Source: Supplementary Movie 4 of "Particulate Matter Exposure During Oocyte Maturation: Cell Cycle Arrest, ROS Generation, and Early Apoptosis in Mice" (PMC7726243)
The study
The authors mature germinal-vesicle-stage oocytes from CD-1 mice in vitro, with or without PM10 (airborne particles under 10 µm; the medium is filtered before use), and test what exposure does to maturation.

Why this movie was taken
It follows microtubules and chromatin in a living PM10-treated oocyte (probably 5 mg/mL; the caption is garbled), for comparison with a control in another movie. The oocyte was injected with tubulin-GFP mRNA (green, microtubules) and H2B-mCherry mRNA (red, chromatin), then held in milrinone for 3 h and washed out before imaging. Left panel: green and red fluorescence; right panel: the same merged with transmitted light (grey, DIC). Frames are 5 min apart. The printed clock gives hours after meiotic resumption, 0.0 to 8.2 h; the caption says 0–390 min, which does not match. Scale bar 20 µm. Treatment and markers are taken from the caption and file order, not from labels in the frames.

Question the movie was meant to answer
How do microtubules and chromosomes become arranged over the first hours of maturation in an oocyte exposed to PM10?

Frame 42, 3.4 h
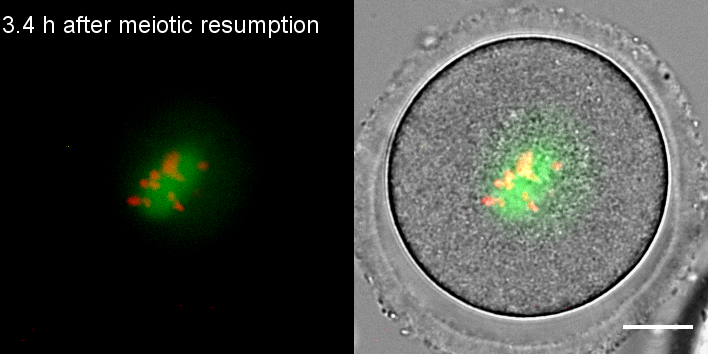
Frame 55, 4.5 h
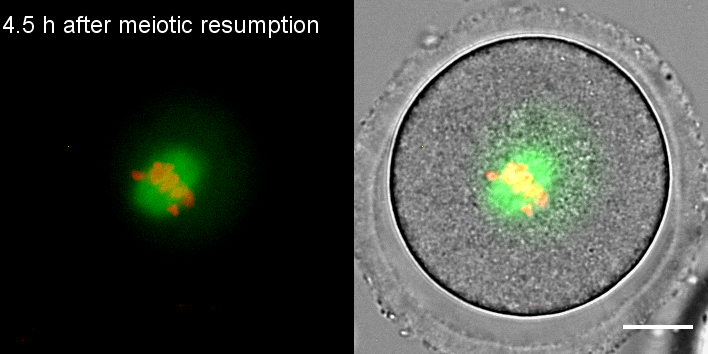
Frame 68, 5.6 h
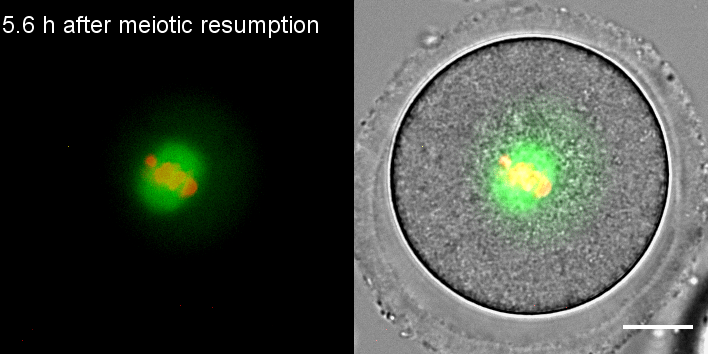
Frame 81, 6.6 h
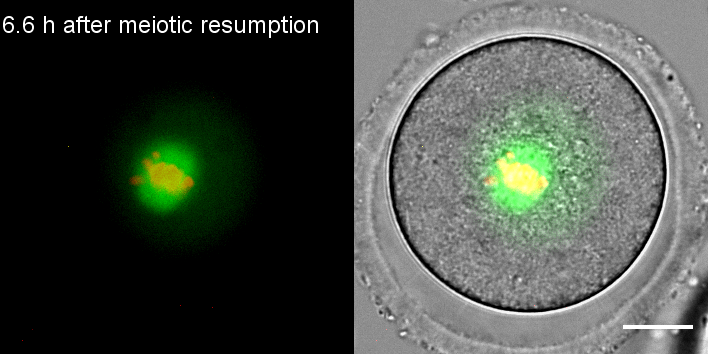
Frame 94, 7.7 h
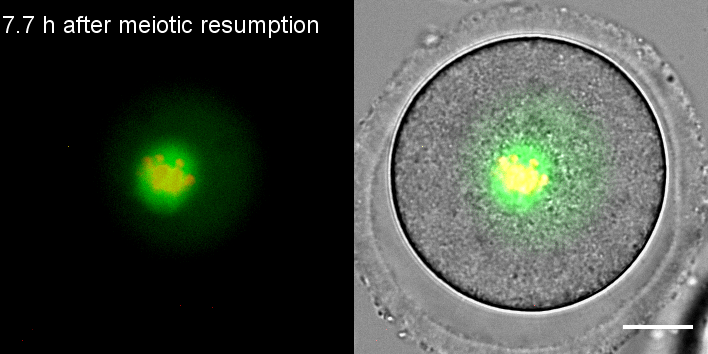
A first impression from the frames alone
The spindle changes shape in reverse order: bar first, rounder later. Frames show two tubulin-GFP patches on either side of the chromatin fusing into a bar by about 3.2–3.4 h (22 by 13 µm in the notes). The mass then shortens and widens to about 19 by 16 µm by 8.2 h. Established: mouse oocyte spindles usually pass from an apolar ball to an elongated barrel, and the notes describe the paper's control doing this. Inference: a few large, poorly fragmented MTOCs may have given early ends that could not be held apart, for example through weak KIF11-type outward force or too few stable kinetochore fibres. The other reading is a normal spindle tilting toward the optical axis, which would also look shorter, rounder and brighter.

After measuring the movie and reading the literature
Spindle turned bar-shaped early, then looked rounder
In one filmed mouse egg cell exposed to air-pollution particles, the chromosome-sorting spindle looked bar-shaped within an hour of the nucleus opening instead of starting as a ball; its later rounding was first real thickening and then a change that tipping toward the camera or true shortening could each explain.

No 3D stack, no pole marker and only one oocyte per condition exist here, so neither a PM10 effect nor a mechanism can be tested. What follows describes 1 of 1 treated tubulin movie and 1 of 1 control.

The mouse oocyte spindle normally begins as a microtubule ball and slowly stretches into a barrel. The control does this: aspect ratio falls to 1.02 at frame 51 and rises to 1.71 by frame 97. Its ball, 19 µm across, is too wide to be the final 14.6 µm barrel seen end-on. The treated oocyte shows the opposite order. Two dim tubulin patches at frames 29-34 join into a bar of about 23 by 12.6 µm, ratio 1.92 at frame 37, ending at 17.7 by 14.9 µm, ratio 1.20. Three thresholds agree and green is not clipped. The observation is confirmed.

'Rounder' hides two processes. In frames 36-60 the mass widens from 12 to 15 µm while total tubulin signal rises about 60% and chromosomes form a thin edge-on plate. The axis therefore lay near the image plane, and this was growth, not tilt or collapse. In frames 60-100 width is constant, length drops from 20.7 to 18.0 µm, signal barely changes, and the plate's short axis grows from 7.8 to 11.1 µm. Tilt predicts that direction of change, but a rigid tilt alone over-predicts plate thickness in 34-35 of 35 frames, and the plate's long axis shrinks, which tilt should not cause. A mixture of tilt and true shortening fits best, near even odds on which is larger.

The less ordinary part is the start. The treated spindle stays above ratio 1.4 from 0.75-0.91 h after envelope breakdown, the control from 4.1-5.0 h. The first reader's mechanisms fit this poorly: blocked MTOC fragmentation gives monopoles and delayed bipolarity, and reduced KIF11 impairs elongation. The nearest precedent is excess kinesin-14: bipolar at 1 h 19 min instead of 4 h 03 min, ball skipped, chromosomes scattered, later shortening. Those spindles are longer early and more pointed later, so the match is in sequence, not form.

Figure 3A prints hourly frames of the sequence, but the passages read describe only disrupted barrels, misalignment and 8 h endpoints; Figures 2 and 4 and the supplement add no spindle shapes. Stacks of many oocytes aligned to envelope breakdown would decide whether the early bar repeats and whether the late change is tilt.

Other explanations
- True late shortening or partial collapse as the larger part. For: length falls about 13%; rigid tilt over-predicts the plate; the paper's fixed treated oocytes include monopolar or scattered spindles. Against: width does not grow, total signal is kept, chromatin widens along the axis. 40%. Weak KIF11 as its cause fits the start poorly: heterozygous Kif11 oocytes have severely perturbed elongation, here it is early. Untested.
- Large unfragmented MTOCs. For: two patches, not many foci. Against: blocked fragmentation gives transient monopolar, then asymmetric, delayed bipolar spindles. About 15% as the cause of the start. Untested.
- Control ball is merely a barrel seen end-on: against, the ball is 19.1 x 18.4 µm at frame 48 but the final barrel is only 14.6 wide. Under 10%.
- Treated bar is a flattened disc seen edge-on: not excluded in a single view. About 20%.
- Oocyte-to-oocyte variation or injection effects unrelated to PM10: not excluded, n = 1 per group.
- Clipping or spliced frames: under 5%.

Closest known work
Nearest: PMC5797964 (opened), HSET/kinesin-14 overexpression in mouse oocytes. Same: bipolar at 1 h 19 min versus 4 h 03 min after envelope breakdown, ball stage skipped, chromosomes scattered pole to pole, early spindle later shortens. Differs: early spindles much longer (mean 36 µm versus about 23 here), later spindles thinner and pointed (here thick and blunt), a motor manipulation rather than a toxicant. Left as new: only that one PM10-exposed oocyte shows a similar sequence.
- PMC4501430 (opened): MTOC fragmentation block; monopoles and delayed bipolarity, opposite timing.
- PMC7253481 (opened): Ndc80/Prc1; spindle shape in 3D, Prc1 depletion delays bipolarity.
- PMC12457643 (opened): Kif11 haploinsufficiency; controls go sphere to bipolar, loss perturbs elongation.
- PMC7726243 (opened): the source.
- PMC8963883 (abstract only): maintenance of bipolarity in C. elegans oocytes.

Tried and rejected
- First script failed on an import.
- Rigid tilt as the sole cause of late rounding: rejected on size. It over-predicts plate thickness in 34-35 of 35 frames.
- Pole edge-width asymmetry: no clear asymmetry.
- Peak brightness: fits tilt, but area loss at constant signal predicts nearly the same rise (area ratio 0.86).
- Red edge sharpness by side: asymmetric (115 versus 54 at frame 70), but red is clipped and the control shows the same (95 versus 53 at frame 100), so not used.
- Projection of chromatin on the spindle axis in a check was contaminated by the printed clock; discarded.
- Control ball as an end-on barrel: rejected, too wide.

